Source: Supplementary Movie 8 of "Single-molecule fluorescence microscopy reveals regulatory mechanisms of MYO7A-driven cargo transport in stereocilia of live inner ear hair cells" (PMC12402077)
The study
The authors use light-sheet microscopy (diSPIM, 37 °C) to follow single myosin molecules in stereocilia, the actin-based protrusions on hair cells, in explanted vestibular epithelia from newborn mice. They test how dimerizing a myosin, or tethering it to the membrane or to actin, affects its behaviour.

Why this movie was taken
It is the no-drug condition of a membrane-anchoring test on a control motor. A vestibular hair cell (P2) co-expresses HaloTag-MYO10-MD-FRB (bovine MYO10 head without tail or coiled-coil, designed as a monomer) and the membrane protein IL2Rα-EGFP-FKBP. The linking drug AP21987 is absent, so the two are not coupled. HaloTag is sparsely labelled with JFX554 (0.3 nM); the single grayscale panel appears inverted, so dark spots are labelled myosin. EGFP does not appear to be shown. Magenta circles, where present, mark molecules selected by the authors. Single plane, every 100 ms, clock 0.0 to 19.9 s. Scale bar 5 µm.

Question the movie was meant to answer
How do individual MYO10 motor heads behave in stereocilia when not anchored to the membrane?

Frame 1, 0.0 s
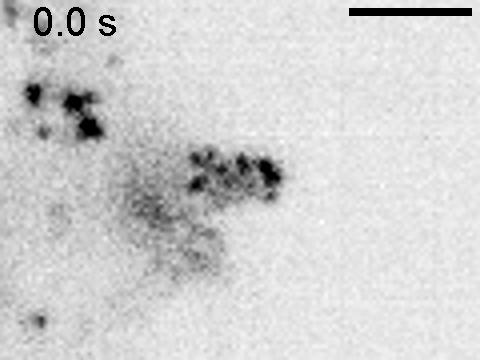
A hair cell's stereocilia are membrane-covered bundles of parallel actin filaments, with their barbed ends toward the tips. MYO10 motors use ATP to step toward barbed ends, and full-length MYO10 is known to carry cargo to the tips of filopodia. This construct keeps the motor head but lacks the coiled-coil and tail, so a lone head should bind actin, stroke, release and diffuse away instead of walking. Its FRB tag could be coupled to the membrane protein IL2Rα-EGFP-FKBP, but without AP21987 it stays free. The movie therefore asks what an unanchored head does alone, as the baseline for asking whether membrane tethering can substitute for dimerization.

At the start, labelled heads are already inside what is probably the hair bundle, a projection about 4 µm long extending from the tissue into clear medium. Compact spots there suggest heads held nearly still during the exposure, probably on actin, and the darkest patch, at the far end, probably contains several molecules near stereocilia tips. The fainter haze toward the cell body fits heads diffusing too fast to resolve, though out-of-focus label would look similar. The dense blobs farther back look too strong for single heads and may be aggregates or vesicles. One frame cannot show whether any head is moving.

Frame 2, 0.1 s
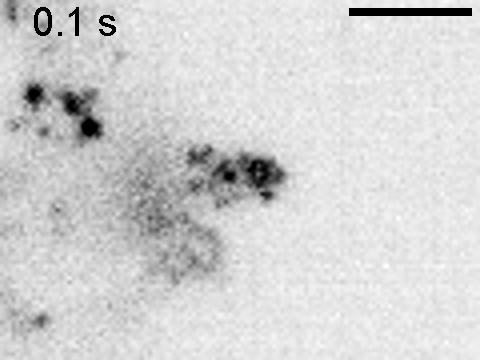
The heads in the bundle are turning over within a single 100 ms step, as expected if an unanchored MYO10 head holds actin only briefly. A strong spot at the lower base of the projection has nearly faded, and the spot just behind the tip has lost its distinct shape. A compact new spot has appeared mid-bundle, about 0.5 µm from the nearest earlier one. If that were one molecule, it would have travelled at roughly 5 µm/s, well above the usual stepping speed of MYO10, so diffusion and rebinding, or the arrival of a different head, is more likely than walking. Blinking, bleaching or movement out of the plane could also remove spots.

The dense blobs behind the bundle stay in place, so tissue drift does not explain the reshuffling, and their persistence supports aggregates or vesicles. The tip region remains rich in label but changes internally, so whether individual heads stay there is unresolved.

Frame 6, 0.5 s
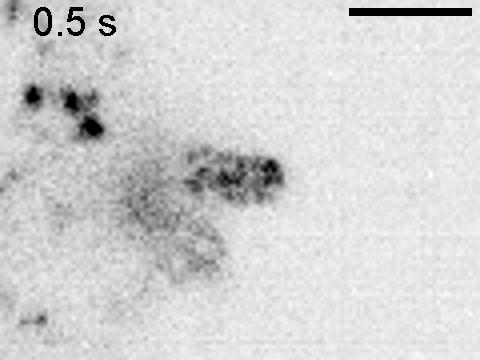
The unanchored heads keep exchanging along the bundle, with no steady tipward procession visible. The compact mid-bundle spot from 0.1 s has lost its shape by 0.2 s, when a strong spot marks the lower base again, only to fade by 0.3 s. That fits a head holding actin for about one exposure, although a blinking dye could also make a spot disappear and return at one site. By 0.5 s, the bundle holds weaker, more evenly spread speckle, probably a mix of brief binding and diffusion.

The tip behaves somewhat differently: a dark spot stays at nearly the same place from about 0.2 to 0.5 s. This could be a longer-held head or several heads replacing one another where actin is dense, so tip enrichment does not by itself show transport.

Below the bundle, the haze fills a rounded bulge with a recurrently darker rim. This may be apical cytoplasm around a label-poor compartment, or a bleb; few heads appear stably held there.

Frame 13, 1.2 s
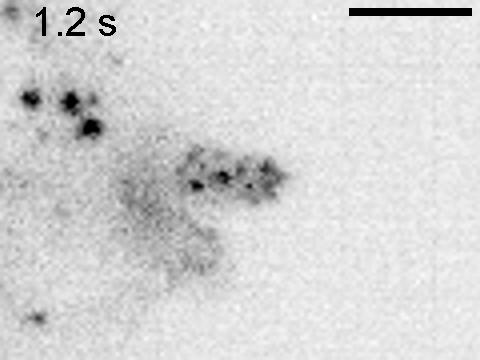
The unanchored heads keep exchanging, but certain sites in the bundle stay occupied or are re-occupied over several exposures. At the lower base, label remains within about 0.1 to 0.2 µm from 0.7 s and sharpens into a compact spot by 1.2 s. The mid-bundle site also recurs, most strongly at 1.1 s, and its spot is still there at 1.2 s, with no advance toward the tip. This qualifies the earlier idea of one-exposure binding: label can stay at a site for about half a second. Since biochemical work puts a MYO10 head's cycle at roughly a tenth of a second or less, repeated rebinding or several heads sharing a spot is more likely than one long attachment, though an immobile, inactive head would look similar.

Near the tip, label forms a curved band along the distal edge at 0.8 to 1.0 s, then weakens by 1.2 s. The heads there probably occupy several neighbouring stereocilia tips without being stably retained, although bleaching or a focus change could add to the loss.

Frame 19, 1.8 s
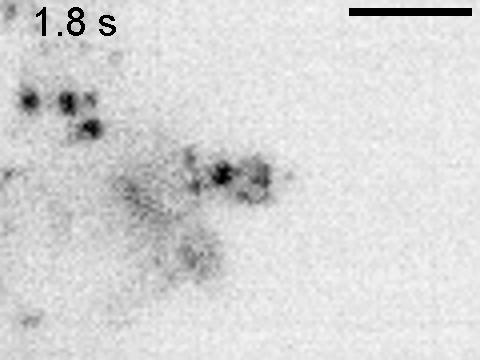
The middle of the bundle keeps hold of myosin label while the tips lose it. The mid-bundle site is occupied in every exposure from 1.2 to 1.8 s, changes shape, then darkens into a broad patch nearly 1 µm across. Its centre stays within about 0.2 µm. A walking motor would probably have moved farther: full-length MYO10 moves smoothly in filopodia at about 1.4 µm/s at 37 °C (PMC5077179). The growth suggests extra heads joining a crowded patch of actin, perhaps where stereocilia overlap or a shorter row ends; an aggregate drifting into focus is also possible.

The lower-base site instead weakens, almost vanishes at 1.5 s, recovers by 1.7 s and fades again, as expected for release and rebinding or a blinking dye.

The tip band has lost about half its label since the start, against about a third for the whole bundle and a fifth for the basal pool and the dense blobs. Bleaching or dark-state entry probably causes the shared decline. The extra loss suggests that dark heads at the tips are not quickly replaced by fresh ones, though tilt could add to it. From 1.3 s a faint separate spot lies 0.3 to 0.5 µm beyond the band, perhaps in one taller stereocilium; how its heads arrived is not resolved.

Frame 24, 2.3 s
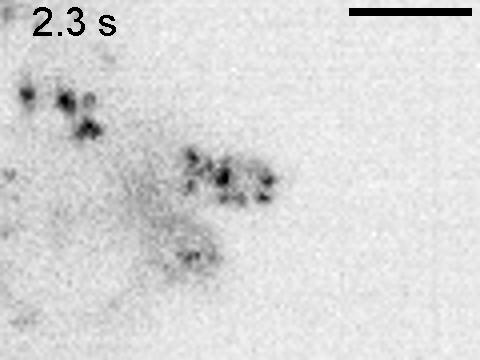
The unanchored heads keep reshuffling around the persistent mid-bundle site, and movement between neighbouring spots still shows no consistent tipward direction. That site stays within about 0.2 µm but shrinks from its broad patch at 1.8 to 1.9 s, becomes irregular by 2.2 s and compact again at 2.3 s. Partial loss and rearrangement favour several heads sharing an actin-rich site over one long-bound molecule, although a shifting aggregate could look similar.

Along the bundle's lower edge, a spot sharpens at 2.1 s, appears about 0.5 µm closer to the base at 2.2 s, then gives way to weaker spots. If one head made that shift, it moved away from the tips too fast for stepping, so diffusion or exchange is likelier. Label at the upper base strengthens by 2.3 s, while the tip band breaks into separate spots and the faint spot beyond it is lost. Heads are therefore probably gaining brief holds throughout the bundle, without evident tip accumulation.

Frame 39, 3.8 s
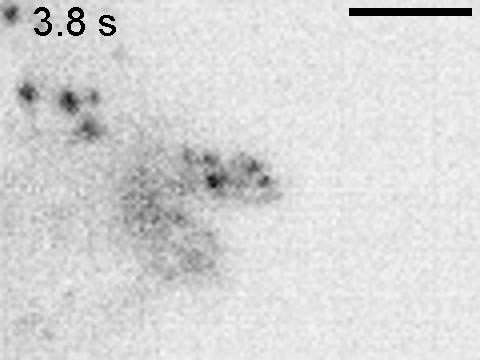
The mid-bundle actin keeps its myosin label while the individual heads there are probably still exchanging. From 2.6 to 3.0 s the label spreads into an oblique streak reaching toward the upper base; by 3.3 s it breaks into spots, and by 3.6 s one compact spot dominates. By 3.8 s that spot lies about 0.3 to 0.4 µm closer to the base, with the dense blobs behind the bundle nearly fixed. Baseward displacement is opposite to barbed-end stepping, so unequal loss and binding at neighbouring sites is more likely than walking, although a mobile aggregate could look similar.

At the tips, heads regroup as separate spots, form a distal arc at 3.6 s, then thin along the lower side, again without progressive accumulation.

In the bulge, label is densest along the lower margin until 3.6 s, then becomes diffuse, while haze nearer the cell body changes little overall. Averaged over these exposures the bulge has a label-poor centre inside a darker rim just over 1 µm across. That supports the compartment suggested at 0.5 s: probably a vacuole or bleb that excludes the heads, with cytoplasm or cortex around it.

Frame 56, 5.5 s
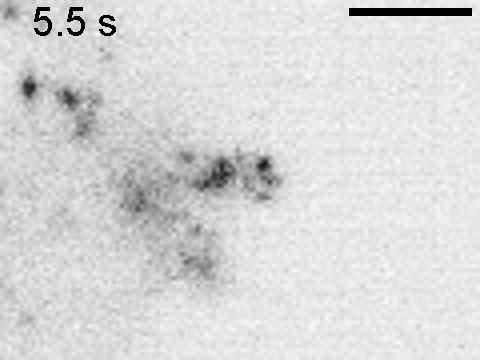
The unanchored heads keep remodelling the mid-bundle cluster without carrying it tipward. Its compact spot remains near the same place to 4.1 s, spreads by 4.4 s, is compact again at 4.6 s, then broadens into an oblique patch by 5.5 s. The patch centre is back near the spot's earlier position, so the baseward displacement at 3.8 s was not sustained travel. Binding and release across several actin-rich stereocilia would explain this, although an aggregate changing shape remains possible.

Tip occupancy fluctuates too: label lines the distal edge at 4.1 s, thins by 4.4 s, recovers by 4.9 s and forms a strong spot with weaker neighbours at 5.5 s. That recovery argues against bleaching alone, and fits recapture of diffusing heads, though focus could contribute.

Label in the bulge also regroups, briefly including a thin streak toward the cell body at 5.2 s that is gone by 5.5 s. A mobile pool with transient binding is likely, but one such streak is weak evidence for an actin filament there.

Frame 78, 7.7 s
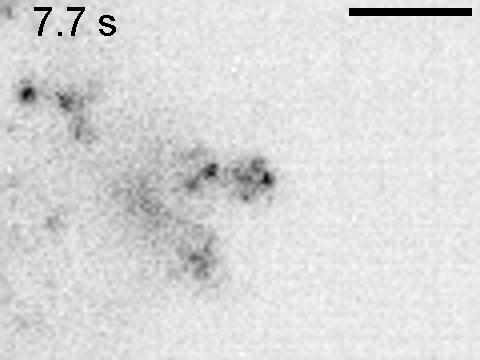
The unanchored heads still gather and disperse at recurring sites, now with a better-held spot at the tips. At 5.9 s the mid-bundle and tip label weakens while the basal pool darkens; by 7.7 s that pool is fainter and the bundle spots are sharp. Heads exchanging between free and actin-bound states would look like this. The dense blobs change little between 5.6 and 5.9 s, so the fall at the tips, more than a third, is hard to explain by a general loss of focus, though a slight tilt of the bundle could contribute.

At the distal edge, one site is occupied until about 6.2 s, is nearly empty from 6.3 to 6.6 s, then is filled again from 6.7 s. From 7.0 to 7.7 s its compact spot stays within about 0.1 µm. Refilling of the same place fits repeated rebinding or several heads sharing accessible actin, better than one cycling attachment; dye blinking would look similar. The spot need not have walked there.

The mid-bundle cluster re-forms obliquely at 7.3 s, then changes orientation and lies about 0.4 µm more baseward at 7.7 s. Its return toward the position seen at 3.8 s suggests neighbouring binding sites used in turn, though slight bundle movement or a turning aggregate could contribute.

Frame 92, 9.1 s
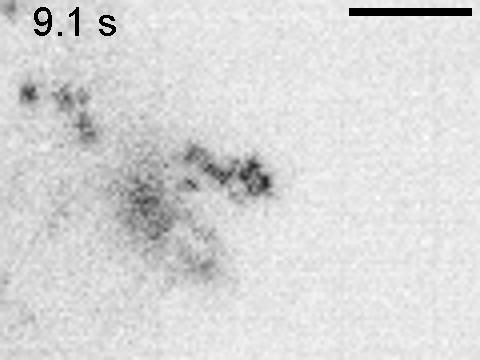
The actin at the tips now holds the most label, while the mid-bundle cluster comes apart and re-forms. The mid-bundle spot scatters by 7.9 s and little remains there at 8.4 to 8.6 s, whereas an upper-base site stays occupied. Such near-complete loss makes one stable aggregate less likely and favours exchanging heads. By 9.1 s, label links the upper base to the tips in an oblique chain, probably heads bound along neighbouring stereocilia; the chain gives no direction of travel.

At the tips, a dense patch persists within about 0.4 µm while changing shape, then splits into several spots. Rebinding or a shared site explains this better than one long attachment.

The basal pool darkens by about a quarter into a rounded haze while the total label in the bulge stays level, so the added heads probably came from the cell body or from elsewhere along the light path rather than from the bulge. The bundle and pool are both strong at 9.1 s, so the opposite changes at 5.9 s were not a consistent exchange between free and bound heads.

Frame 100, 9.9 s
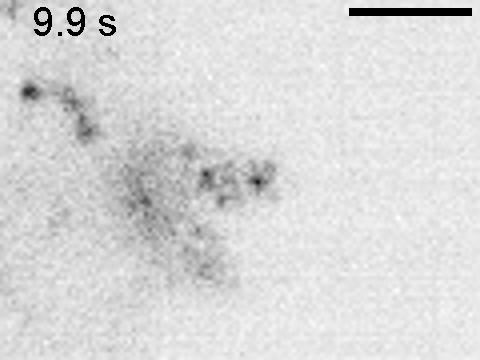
The actin at the tips keeps a focus of myosin label while the heads around it are lost and replaced. The broad tip patch thins over this interval, yet one dark spot stays within about 0.2 µm. That is far longer than one expected head cycle, so rebinding, several heads or an inactive head again fits better than one cycling attachment. The oblique chain fades from 9.4 s and is weak in mid-bundle by 9.6 s. Label then re-forms there at 9.7 s and is compact at 9.9 s without visible delivery from the base, as expected for capture from solution.

The basal pool fades by 9.4 s, darkens at 9.6 to 9.8 s, then fades again, while the dense blobs persist. A few free heads diffusing micrometres per exposure would probably cause such swings, though focus could contribute.

Label outlines a ring about 1.5 µm across in the bulge at 9.4 s and again at 9.8 s. The same pale centre returning in place suggests a lasting label-poor compartment, perhaps a vacuole or bleb with heads around its edge.

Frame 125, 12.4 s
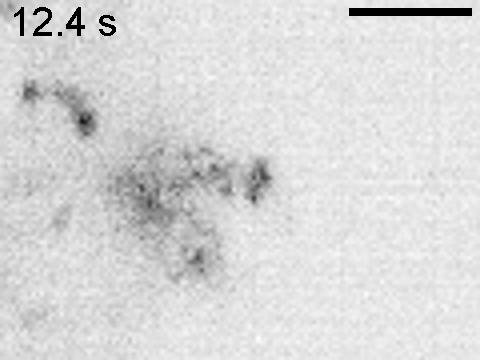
The mid-bundle actin holds myosin label in one place for about 2 s, then lets it disperse, again without steady travel. Its main spot stays within about 0.1 to 0.2 µm from 9.9 to 12.0 s while its neighbours change: a second spot sits beside it at 10.7 s, and by 11.6 to 12.0 s a chain of label links it to the tips. By 12.4 s only weaker spots remain, one about 0.5 µm more distal. That single tipward shift could be walking, but exchange of heads between neighbouring stereocilia is likelier.

Tip label falls by almost half between 10.5 and 11.6 s, then returns to its earlier level by 12.2 s as a band across several probable stereocilia tips. Bleaching alone could not restore it, so fresh heads are probably captured there, or the tips tilt back into the light sheet; occupancy fluctuates rather than accumulating.

The bulge shows its outline again at 11.2 s; spots at 12.0 and 12.4 s lie toward its lower rim, so they remain compatible with heads around a label-poor compartment. The outer dense blob weakens while its neighbour darkens, so these structures are less constant than I described, although tilt or focus could contribute.

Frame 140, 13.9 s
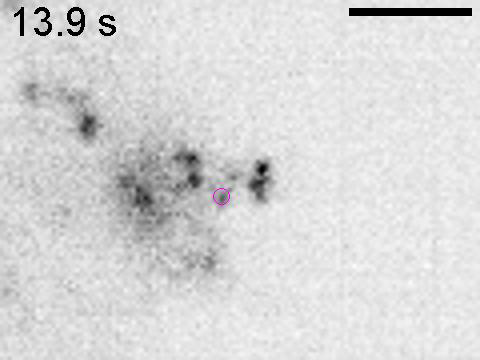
One unanchored motor now travels toward the tips in a sustained run. The molecule, which the authors marked as directional and processive, is marked from 12.7 s and distinct in the distal half of the bundle from 12.8 s; it advances at every exposure until it is marked within the tip band at 13.5 s. It covers about 1.1 µm in 0.8 s with no reversal, at a steady 1.4 to 1.5 µm/s. That matches the smooth tipward movement of about 1.4 µm/s reported for full-length MYO10 in filopodia at 37 °C (PMC5077179), so motor stepping is a better explanation than chance diffusion. A strict monomer should detach between strokes. Yet in filopodia, MYO10 lacking its coiled-coil but keeping its tail still moves and collects at tips (PMC5077179), so brief pairing of heads or a weak extra attachment could keep this one on actin. From about 13.2 s it overlaps other label, so its final approach depends on the authors' tracking.

Elsewhere, mid-bundle label stays weak until a chain forms at 13.6 s, then gives way to two compact spots nearer the base by 13.9 s, fitting capture from the basal pool, which has darkened by about a quarter. The tip label resolves into two dense spots. Another selected molecule, isolated at the bundle's lower edge, is too new to judge.

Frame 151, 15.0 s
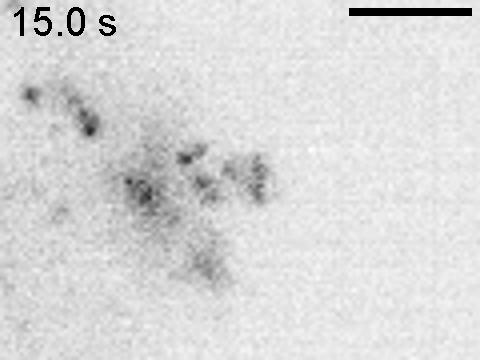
A second unanchored motor has moved tipward, more haltingly than the first. The selected molecule at the bundle's lower edge advances about 0.7 µm from 13.9 to 14.6 s, at roughly 0.9 µm/s, with a pause at about 14.1 to 14.3 s and no clear return. It then makes no further progress. Its speed is below the 1.4 to 1.5 µm/s of the earlier run but above the roughly 0.66 µm/s measured for MYO10 dimers on actin bundles in vitro (PMC5025751), so stepping interrupted by a stall is plausible. It is distinct at 13.9 to 14.2 s and again at 14.4 s, but otherwise faint, so the later track depends partly on the authors' selection. It is last marked at 14.9 s, about 0.6 µm short of the tip band, with little label left; release, bleaching or blinking could explain that. A lone head should detach between strokes, so chance pairing, a weak extra attachment or biased rebinding remains possible.

Elsewhere, mid-bundle spots scatter by 14.3 s and regroup from 14.6 s, as before. The tip label thins from a dense streak to weak speckle, so these runs do not produce visible accumulation.

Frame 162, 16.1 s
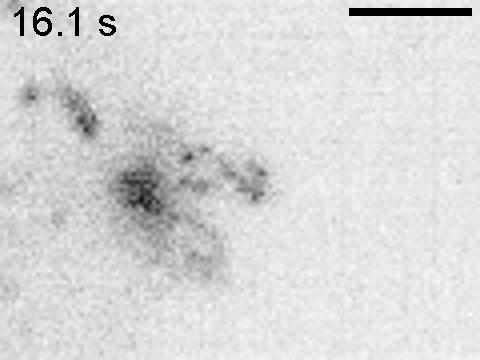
The unanchored heads are again being released and recaptured at fixed sites, and no travelling molecule stands out. The upper-base spot weakens from 15.4 s, is nearly lost at 15.9 s, then returns by 16.1 s within about 0.1 µm of its starting point. Rebinding to the same accessible actin explains this more simply than stepping, although dye blinking would look alike. The mid-bundle site also empties by 15.4 s, regains compact spots from 15.6 s and fades by 16.1 s.

The tip heads rearrange from a band into two lobes, then concentrate toward its lower end by 15.9 s without lasting gain. A faint chain joins them to the upper base by then, but shows no direction of travel.

The basal pool fluctuates and ends at its darkest here while bundle label is weak. Heads entering from the cell body or leaving actin could contribute, but the bulge and the dense blobs also soften, so a focus change remains possible.

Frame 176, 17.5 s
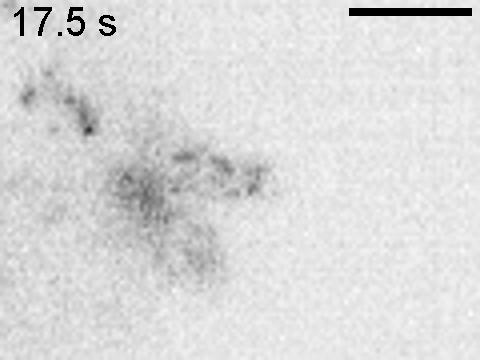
The unanchored heads are still binding and leaving the same parts of the bundle, with no clear run toward the tips. A compact mid-bundle spot is present at 16.3 and 16.6 s, almost gone at 16.8 s, back within about 0.3 µm at 17.0 s and dispersed again by 17.3 s. Release and recapture on accessible actin fits this, as does a blinking dye. By 17.5 s, label along the upper side forms two short streaks. If one head drew such a streak within a single exposure, it would be moving far too fast for stepping, so neighbouring bound heads or diffusion along a stereocilium are likelier. The tip label darkens at 17.3 s but thins by 17.5 s, so retention remains temporary.

The basal pool peaks at 16.3 s and falls, unevenly, to a faint haze. The bundle shows no matching lasting gain, so free heads probably diffused away or bleached. The dense blobs sharpen late, so a focus shift remains possible.

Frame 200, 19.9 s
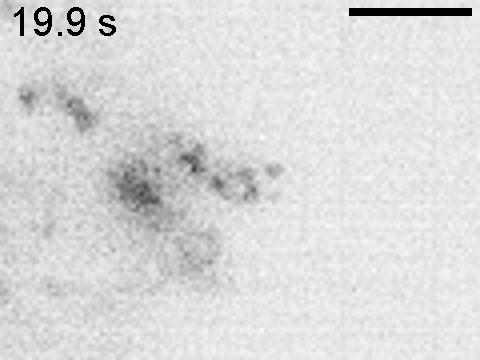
The unanchored heads mostly end the movie as they began, gathering and dispersing at recurring sites, but one spot near the tips shifts outward. From about 18.2 s it advances from the edge of the tip group and by 18.9 s lies about 0.6 µm farther out, averaging roughly 0.7 to 0.9 µm/s. A neighbouring tip spot stays within about 0.2 µm, so the whole bundle did not move. The spot briefly widens into two lobes and falls back at 18.6 to 18.7 s, so one head stepping along a taller stereocilium and two heads binding in turn both remain possible; the authors did not mark it. It then remains beyond the main tip group to 19.9 s, within about 0.2 µm of one place, as expected for a motor held at an actin end.

Mid-bundle actin holds a patch at 18.3 s, is sparse at 18.7 s, carries a patch about 1 µm across by 19.1 s, somewhat nearer the tips, and loosens into scattered spots by 19.9 s. Capture and release of diffusing heads explains this better than delivery from the base, although clustered label could also drift through focus. The upper-base site darkens at the end and the basal pool slightly, so the pool is not simply emptying into actin.

Overall, the tips have lost more than four fifths of their starting label and the bundle about three fifths, while the pool is almost as dark as at the start. Bleaching of bound heads with a refreshed cytoplasmic pool probably explains this, though focus could add. Tipward runs are therefore exceptions to mostly local turnover.

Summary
MYO10 heads bind stereocilia actin, stroke and release; full-length MYO10 is thought to use two coupled heads to walk toward barbed ends at the tips. The tail-less heads here, not linked to the membrane, mostly gathered and dispersed at recurring sites, with spot patterns fading over a few tenths of a second. At 0.0 s they lay along the bundle, densest near the tips. A mid-bundle cluster darkened at 1.8 s, lay more baseward at 7.7 s, was nearly gone at 8.4 to 8.6 s, re-formed by 9.9 s, and emptied and refilled several times later. Repeated rebinding from a diffusing pool explains this best, though blinking, bleaching and focus also affect the spots. Two molecules marked by the authors travelled tipward: about 1.1 µm at 12.7 to 13.5 s and about 0.7 µm at 13.9 to 14.6 s. An unmarked spot shifted about 0.6 µm outward near the tips at 18.2 to 18.9 s. Tip label fluctuated but fell by more than four fifths overall, and bundle label by about three fifths, probably largely through bleaching. The haze near the cell body, probably mobile heads, fell early, rose to a peak near 16.2 s and ended almost as dark as it began.

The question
Largely answered for this cell. Unanchored heads mostly showed local appearance and loss, as the changing clusters at 0.0, 1.8, 7.7 and 19.9 s show, but a few moved directionally toward the tips. The first marked molecule ran steadily at 1.4 to 1.5 µm/s (12.7 to 13.5 s), matching MYO10 in filopodia at 37 °C (PMC5077179). The second advanced at roughly 0.9 µm/s with a pause (13.9 to 14.6 s, then stalled). Rapid directed movement without anchoring therefore occurs but is rare. The runs are short, the first merges with tip label and the second becomes faint, so exchange between heads is not fully excluded. Crowding hides individual heads. In the companion movie with AP21987, marked molecules move more slowly, averaging about 0.6 to 0.7 µm/s including stalls, but this single-cell record cannot establish what anchoring changes.

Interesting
1. Mid-bundle, upper-base and tip sites repeatedly lose and regain heads; one tip site emptied at 6.3 to 6.6 s and refilled from 6.7 s. They could be accessible actin, such as shorter-row tips or overlapping stereocilia, or slow-moving clusters. I am moderately sure of the recurrence, less of its cause. Co-imaging actin and a row-specific tip protein, with an actin-binding-deficient head as control, would test this.

2. Heads designed as monomers make short tipward runs. Chance pairing, a weak second attachment or biased rebinding could allow this; I am fairly confident in the first run, but not in its mechanism. MYO10 lacking its coiled-coil but keeping its tail also reaches filopodial tips (PMC5077179). Stepwise bleaching counts, an ATPase-dead mutant and comparison of tipward with baseward displacements against a diffusion model would help.

3. The bulge beside the bundle has a label-poor centre inside a darker rim just over 1 µm across in averages throughout the movie, clear in single exposures at 9.4 and 9.8 s. It could be a bleb with heads near its cortex or cytoplasm around a vacuole. I am confident in the ring, not in its identity. Membrane and actin markers, z-stacks and unlabelled or untransfected cells would distinguish these and show whether imaging or overexpression causes it.

